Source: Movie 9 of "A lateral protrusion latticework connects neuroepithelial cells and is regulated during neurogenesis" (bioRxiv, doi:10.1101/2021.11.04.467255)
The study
The authors label scattered cells in the neural tube of chick embryos and film the cells' apical endfeet (the ends facing the fluid-filled lumen) to describe the membrane protrusions at and just below the apical surface.

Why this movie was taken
It is part of the basic description of protrusions that extend sideways from the endfeet below the adherens junctions. The neural tube was electroporated at stage HH10-12 with the membrane marker pm-eGFP, and explants of the interlimb neural tube were cultured at HH17-18 and filmed face-on from the apical side. No drug or mutant protein is reported for this movie. Single greyscale panel: bright signal is pm-eGFP in the plasma membrane. Labelling is mosaic, so dark areas can contain unlabelled cells. Each frame is a maximum intensity projection of deconvolved optical sections (by default 10 sections, 0.5 µm apart), taken every 5 s. The printed clock runs from 00:00 to 10:00, read as min:s from the stated interval. No scale bar is shown.

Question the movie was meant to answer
How do the lateral protrusions of labelled endfeet behave over time, and how are they positioned relative to those of other labelled cells?

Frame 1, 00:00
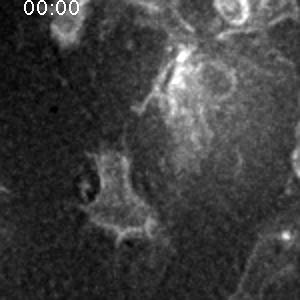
Neuroepithelial cells of the chick neural tube span the wall of a pseudostratified epithelium, and each sends a narrow endfoot to the lumen. Cadherin-based adherens junctions, backed by actin, ring each endfoot and hold it to its neighbours. Just below this belt, endfeet can push thin membrane extensions sideways, between or across adjoining cells. In other tissues, similar filopodia-like protrusions are built by actin and can carry contact-dependent signals such as Notch ligands; whether these do so cannot be judged from a membrane marker. The movie asks how long such protrusions last, how they move, and whether they reach other labelled cells.

At the start, protrusions are already deployed. One endfoot, outlined by pm-eGFP, has concave sides and short spikes drawn out at its corners, as if its membrane were pulled or extended along cell borders. Across a dark gap, probably filled by unlabelled cells, a brighter cell extends a longer process that bends or forks at its tip. A faint thread rises from the first endfoot toward that tip, so the two cells may already be close to meeting, though the projection flattens depth and cannot prove contact. One frame cannot show which protrusions are growing, retracting or stable.

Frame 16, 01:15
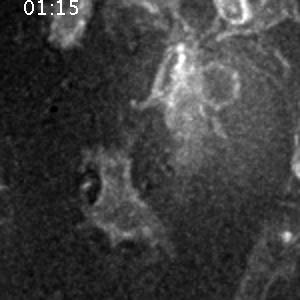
The endfeet keep remodelling their lateral protrusions within tens of seconds, while the endfeet themselves hardly shift. The brighter cell's long process persists throughout, but its forked end re-aims: it points mainly toward the lower endfoot at 00:10–00:15 and again around 00:45–00:55, and sideways at about 00:25–00:35 and from 01:00, ending in a small knob by 01:15. Its base stays anchored, so the tip is either pivoting or favouring one branch and then the other, probably through actin turnover and the give of neighbouring membranes.

The lower endfoot redistributes its protrusions: the spike on the lateral border facing away from the bright cell shortens early, while the corner beside it draws out into a longer, faint extension. Its thread toward the bright cell is visible until about 00:35, fades at 00:40–00:50, returns at 00:55–01:05 and is blurred again by 01:15. This could be repeated probing or movement out of the imaged depth, and gives no evidence of stable contact. From about 01:05 a short process also becomes clear on the bright cell's other side.

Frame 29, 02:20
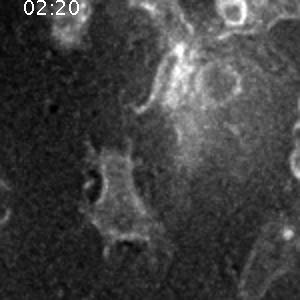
The lower endfoot probes the gap between the two labelled cells with an intermittent, filopodium-like protrusion. From its corner nearest the bright cell, a thin, nearly straight thread is clear at 01:25 and longest at 01:35, when it runs alongside the bright cell's tip and slightly past it. It drops out at 01:40, reappears beaded and faint between 01:45 and 02:05, and by 02:10–02:20 little more than a stub is clear. This strengthens the idea of repeated probing, though drift out of focus could contribute. The tips come close, but they form no visible lasting link.

The bright cell's long process outlasts these excursions. Its shaft stays anchored while its end thins: the knob looks separated at 01:40–01:50, and by 02:20 the end is a shorter hook with a very faint continuation, probably local membrane and actin turnover. Its opposite short process breaks up into faint spots by 01:50.

The lower endfoot also regrows a spike at its far corner, beside a still-concave edge. The spike emerges at about 01:45–01:55 and is near its full length by 02:15, so it extends in roughly 30 s.

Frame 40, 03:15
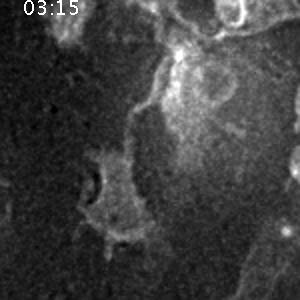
The two labelled endfeet now appear to meet through protrusions sent from both sides. The lower endfoot moves first: from the stub left at 02:20 its faint thread is traceable again along the same route by 02:30, bends toward the bright cell's process tip at 02:35 and nearly touches it at 02:45. The bright process then lengthens and turns along this thread from 02:55, and by 03:05 pm-eGFP runs in an unbroken line between the cells, still present at 03:15. Earlier probes left no visible lasting link; this one holds for at least 10 s.

The bright stretch reaches well down the shared path at 03:05, then draws back, so by 03:15 the line is kinked, bright above and dimmer below, as expected if two differently labelled membranes abut or overlap there. Adhesion between the tips is possible, but the projection could also superimpose protrusions at different depths, and a membrane marker cannot show fusion or signalling.

The lower endfoot keeps its far spike and draws out a faint new extension from its outer corner, so protrusive activity is not confined to the meeting site.

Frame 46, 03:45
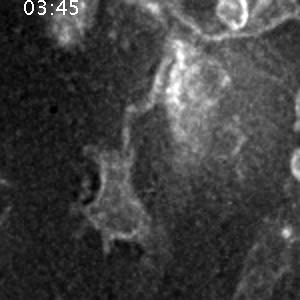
The apparent meeting between the two endfeet now lasts: the pm-eGFP line first seen complete at 03:05 can still be followed at 03:45, about 40 s in all. That is only slightly longer than the lower endfoot's opening thread, which stayed visible for about 35 s, so duration alone does not yet set this apart. The shared path held from frame to frame makes a chance crossing less likely and favours tip adhesion, though overlap at different depths remains possible. In cultured hippocampal neurons, dendritic filopodia also make transient contacts with one another, with the adhesion-complex protein β-catenin concentrated there [PMC3788765]; nothing here reports such proteins. The lower strand is beaded or faint at times, so membrane continuity is not shown.

The path stays sharply kinked, and by 03:45 a small knob sits at the bend, perhaps where one tip overlaps the other. A freely suspended strand under tension should straighten, so the process is probably constrained by unlabelled neighbours or their borders, or is under little pull. Neither endfoot is visibly drawn toward the other.

The lower endfoot's far spike persists, slightly shorter, while its faint outer-corner extension curves, then largely fades by 03:45. Protrusions away from the link therefore differ in persistence while the link holds.

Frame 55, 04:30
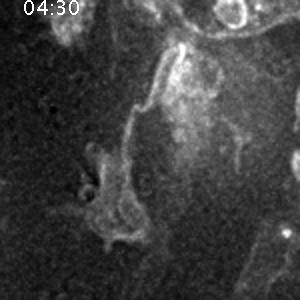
The link between the two endfeet holds and becomes better defined: the pm-eGFP line is traceable throughout and has now lasted about 85 s. Its lower strand brightens and runs smoothly into the lower endfoot's border by 04:30, which favours sustained tip adhesion over a chance crossing, although depth overlap is still not excluded.

The bend stays nearly fixed until about 04:20. By 04:30 it has shifted slightly toward the bright cell, the sideways segment is shorter and the lower strand is straighter. Some slack has probably been taken up, by pulling or tip remodelling, but the remaining sharp kink argues against strong tension along a free strand.

Elsewhere, protrusions keep turning over. The lower endfoot's far spike shortens after about 04:10, while a faint lateral extension reaches outward from 04:20. On the bright cell's opposite side, scattered spots give way by 04:30 to a thin, branched process, through either rapid extension or movement into the imaged depth.

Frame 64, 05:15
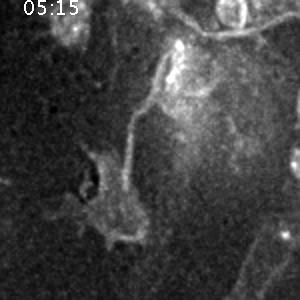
The bright cell's process now appears to advance along the lower cell's protrusion and onto its endfoot. The bright stretch, which ended well short of the lower endfoot at 04:40, extends down the strand over about 30 s, and by 05:10–05:15 it is a rod that passes the endfoot's corner and ends abruptly within its outline, brighter than the membrane around it. The cells, end to end at first, would then overlap along their length, about 130 s after the link first appeared complete. Membrane redistribution or a change in depth could look similar, partly because the endfoot's corner also brightens before the rod reaches it.

The link straightens at the same time. Its sharp kink opens from 04:40, briefly sharpens at 05:05 and is a shallow bend by 05:15, while neither endfoot moves noticeably toward the other. The strand has therefore probably lost slack, through mild tension, tip extension along a shorter route or yielding neighbours; the remaining bend still suggests some lateral constraint.

Elsewhere, the lower endfoot's rounded corner protrusion thins into a spike by 05:10, its outer lateral extension persists, and the bright cell's branched far-side process breaks into faint fragments. A rounded membrane outline beside the base of the bright process, present since the start, keeps its size but has shifted toward that base.

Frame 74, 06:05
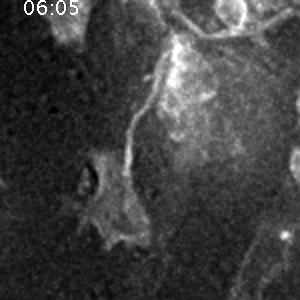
The link between the two endfeet persists, now about three minutes after it first appeared complete, but it hardly straightens further. Its angular bend rounds into a smooth curve by 05:50–06:05 while the path stays about 4% longer than a straight line and neither endfoot moves appreciably. This is consistent with mild tension or yielding neighbours rather than strong pulling.

The overlap with the lower endfoot is not fixed. The end of the bright rod draws back gradually, so that by 06:05 it lies nearer the bright cell than at 05:15, and the lower endfoot's border tapers up to meet it. The bright tip has probably slipped back along the lower cell's membrane while staying adherent, perhaps drawing out that corner. Redistribution of membrane or a depth change could look similar.

Other protrusions start or change meanwhile. The bright cell sprouts a short side spike from the shaft near its base, visible from 05:50 and still present at 06:05, so a linked process can still start new protrusions. A third labelled cell, on the bright cell's side away from the link, puts out a short, thin process from its corner from about 05:20. The lower endfoot's spike on the side facing away from the link becomes blunt but keeps its place, and its outer extension fades.

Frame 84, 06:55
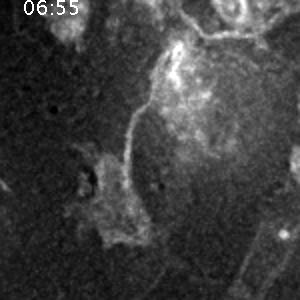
The bright process slips back, then re-advances over the lower endfoot, while the link holds about 230 s after it first appeared complete. Its bright end continues to retreat until about 06:30, when it lies close to the endfoot's nearest corner; from 06:40 it pushes forward again, and by 06:55 it reaches about as far into the endfoot's outline as at 05:15. The overlap can thus shorten and lengthen without losing the link, as expected if one tip slides along the other cell's membrane, though redistribution of pm-eGFP could look similar.

From about 06:30 a bend also sharpens again where the strand leaves the bright cell's margin, and by 06:55 the strand there is thinner and dimmer. Rising tension alone should have flattened this bend, so tip remodelling or shifting neighbours probably shape the path too.

Unlinked protrusions turn over meanwhile. The bright cell's side spike weakens after about 06:20 and is gone by 06:55, having lasted about a minute at most. The third cell's short process lengthens at 06:40, then is back to a stub by 06:55. The lower endfoot draws out thin extensions away from the link at 06:40–06:45, and faint thread fragments lie between its outer corner and another labelled cell around 06:50.

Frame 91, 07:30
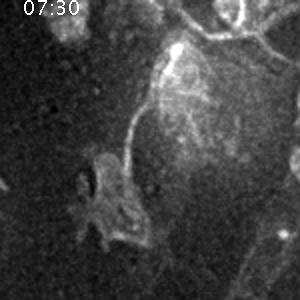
The third labelled cell, bordering the bright cell on the side away from the link, now extends its lateral process in a burst. The stub left at 06:55 roughly doubles in length by 07:10, and then holds near that length to 07:30, crossing territory probably filled by unlabelled cells. Growth from a fixed base suggests actin-driven extension, perhaps along a cell border, rather than a strand drifting into depth.

The lower endfoot may also reach toward a further labelled cell. At 07:05 a very faint thread can be followed from near its outer corner across the gap to that cell's corner; it is fragmentary before and after. If it is a lateral protrusion, this contact is far briefer than the main link, but the border of a dimly labelled cell could look similar.

The main link persists, now about 265 s after it first appeared complete. Its bend near the bright cell loosens, sharpens again around 07:20 and is a smooth curve by 07:30, so its shape fluctuates. The bright rod overlaps the lower endfoot less after about 07:10, consistent with renewed slippage or a redistribution of membrane.

The lower endfoot sharpens two spikes away from the link, and its far edge becomes concave again. On the bright cell's far side, a curved thread seen at 07:00 breaks up by 07:20.

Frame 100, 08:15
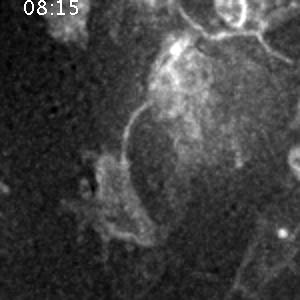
The link between the two endfeet is still traceable about 310 s after it first appeared complete, but it thins and dims, most clearly from 08:00. The bright rod no longer lies along the lower endfoot. Instead, the strand joins that cell's nearest corner, and its curve runs on into the endfoot's side border. The bright cell's tip has probably slipped back or thinned while staying attached, though some membrane leaving the imaged depth could look similar. The smooth, bowed path, with neither endfoot moving closer, still argues against strong pulling.

The bright cell meanwhile redistributes membrane near the base of its process: a ridge that lay in line with the link at 07:30 gives way by 08:00 to one angled away from it. On its far side, a process with a knobbed tip is clear at 07:45–08:05, then dims to a short remnant by 08:15.

The third cell's process holds close to its full length, with a kink, so its growth was a brief burst followed by a stable phase. The lower endfoot's two spikes become blunt or faint by about 08:05, but from 07:40 its outer side draws out a lateral process, broad by 08:05, and at 08:15 its far spike begins to extend again.

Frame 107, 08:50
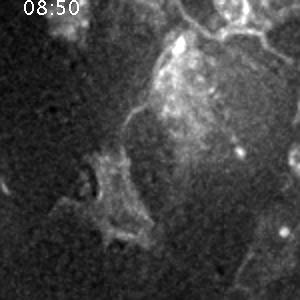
The link between the endfeet weakens sharply, about 345 s after it first appeared complete. The strand becomes more angular from about 08:40 and its lower stretch dims from 08:45. By 08:50 that stretch is barely above background, while the bright cell's part fades before reaching the lower endfoot, whose corner rises toward it as a faint spike. A thinning strand, a tip contact giving way and a brief loss of focus would look alike in one dim frame, so a break cannot be called. Neither endfoot has recoiled, so there is probably little tension.

On its far side, the bright cell rebuilds the process reduced to a remnant at 08:15. Its tip swells into a bright knob from 08:20 and is compact by 08:50, on a faint shaft, perhaps as membrane gathers there. The rounded membrane outline beside the bright process, indistinct for the past minute or more, sharpens at 08:30–08:45, then blurs; it could be an apical bulge, a large internal compartment or an overlapping cell.

The lower endfoot extends its far spike again, longest at about 08:25–08:35, and its outer lateral process thins and bends from about 08:40. Probing therefore continues as the link weakens.

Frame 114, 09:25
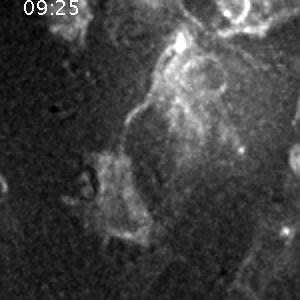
The link between the two endfeet holds, but only by a faint strand. After its low point at 08:50, pm-eGFP again traces a path to the lower endfoot's corner at 08:55–09:00, and after dimming at 09:10–09:20 it can still be followed at 09:25, about 380 s after the link first appeared complete. The bright stretch now ends near the bend, with a dim lower strand beyond it, much as when the cells first met. The bright process has probably withdrawn along the shared path, leaving the lower cell's thin protrusion, or a thinned remnant of its own, to span the rest of the gap; some of the dimming could be membrane leaving the imaged depth.

The third cell's lateral process shortens from about 08:55–09:00 and is gone beyond the cell corner by 09:10–09:15. Its stepwise loss favours retraction, about two minutes after its burst of growth.

On the bright cell's far side, the knob shrinks from 09:05–09:10 but stays in place, perhaps as membrane drains back along the shaft. The rounded outline beside the bright process stays recognisable but shifts slowly away from the base of that process, so it is probably one lasting, mobile structure rather than a fixed feature. The lower endfoot's outer process shortens to a stub.

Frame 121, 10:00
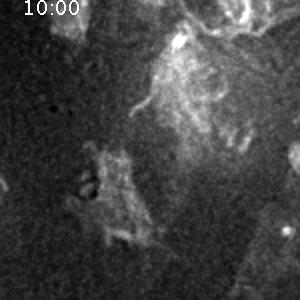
The link between the two endfeet finally gives way, after about 395 s. A faint, beaded lower strand still reaches the lower endfoot at 09:40, but by 09:50 it has nearly vanished, and at 09:55–10:00 the bright cell's process ends freely in the gap. The break lies near the old bend, where bright and dim membrane met. This suggests that the lower strand, probably the lower cell's protrusion, thinned or retracted, leaving the bright tip behind. Loss from the imaged depth is less likely over three frames but not excluded. Neither endfoot recoils and the bright stub barely shortens, so the link probably bore little tension.

Both cells keep probing: the lower endfoot raises a short hooked spike from the other corner of the edge that faces the bright cell and re-extends its far spike at 09:30–09:50, and the bright cell's far-side knob opens into a V by 09:50, leaving short angled segments.

Over ten minutes, unlinked protrusions varied widely. Threads and side spikes lasted tens of seconds, the third cell's process nearly four minutes, and the lower endfoot's far spike kept a stub at one site for about six minutes while its length pulsed. The contact's six and a half minutes therefore cannot by itself show that adhesion stabilises protrusions.

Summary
Neuroepithelial endfeet, held to neighbours by adherens junctions, extend thin lateral protrusions below this belt, probably by actin assembly. Here they probe repeatedly while the endfeet stay largely in place. From 00:00 the bright cell holds a long process toward the lower labelled endfoot, which sends out a thread that fades and returns along one route, as at 01:25–01:35. By 03:05 pm-eGFP runs unbroken between them across territory probably filled by unlabelled cells. This apparent contact lasts about 395 s. It is kinked at 03:15; between 04:40 and 05:15 it straightens as the bright process seems to advance onto the lower endfoot. The overlap shrinks by 06:30, is regained by 06:55 and is lost by about 08:00. The link is intermittently faint after 08:45 and nearly gone at 09:50; at 10:00 the bright process ends freely, without endfoot recoil. Other protrusions vary: the bright cell's side spike lasts about a minute at most, while a third cell's process, short from about 05:20, roughly doubles in length between 06:55 and 07:10 and retracts by about 09:10. Endfeet thus combine rapid probing with at least one prolonged apparent contact.

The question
The movie answers partly. Lateral protrusions are dynamic: they extend, bend, branch and shorten within seconds to minutes, while some sites stay active much longer; the bright cell's process persists throughout in changing form. Protrusions from two separated labelled endfeet lie along a shared path, meet end to end, appear to slide over each other, then part; 03:05–03:15, 05:15, 06:30–06:55, 08:15 and 09:50–10:00 show this best. Others point elsewhere, and at 07:05 a very faint thread may link the lower endfoot to a further labelled cell, so the bright partner is not its only target. Contact remains an inference, because both cells carry the same marker and the projection flattens depth. Mosaic labelling hides contacts with unlabelled cells, and one linked pair cannot establish how common this arrangement is.

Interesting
1. The linked protrusion outlasts the thin threads and side spikes, but not every unlinked one by much: the lower endfoot's far spike keeps a stub at one site from about 01:50 to 07:40, pulsing in length. Adhesion may stabilise the link, though the bright process was already persistent before linking. Confidence: low. Test: measure many lifetimes in two-colour mosaics, with tagged N-cadherin and with cadherin function blocked.

2. The bright process ends near one site at 00:00, bends there at 03:15 and ends there again after the break at 10:00. An unlabelled cell corner may guide it and mark where the tips adhere. Confidence: moderate for the recurrence, low for the cause. Test: label all junctions with ZO-1 and follow the tip in three dimensions.

3. A rounded membrane outline beside the bright process is visible from 00:00, keeps its size while shifting toward the base of the process between about 03:20 and 05:25, is indistinct around 07:00–08:20, sharpens there by 08:45 and shifts back by 10:00. It could be an apical bulge, a large internal compartment or an overlapping cell. Confidence: moderate for the movement, low on identity. Test: inspect single optical sections with a lumenal dye and endosome markers.

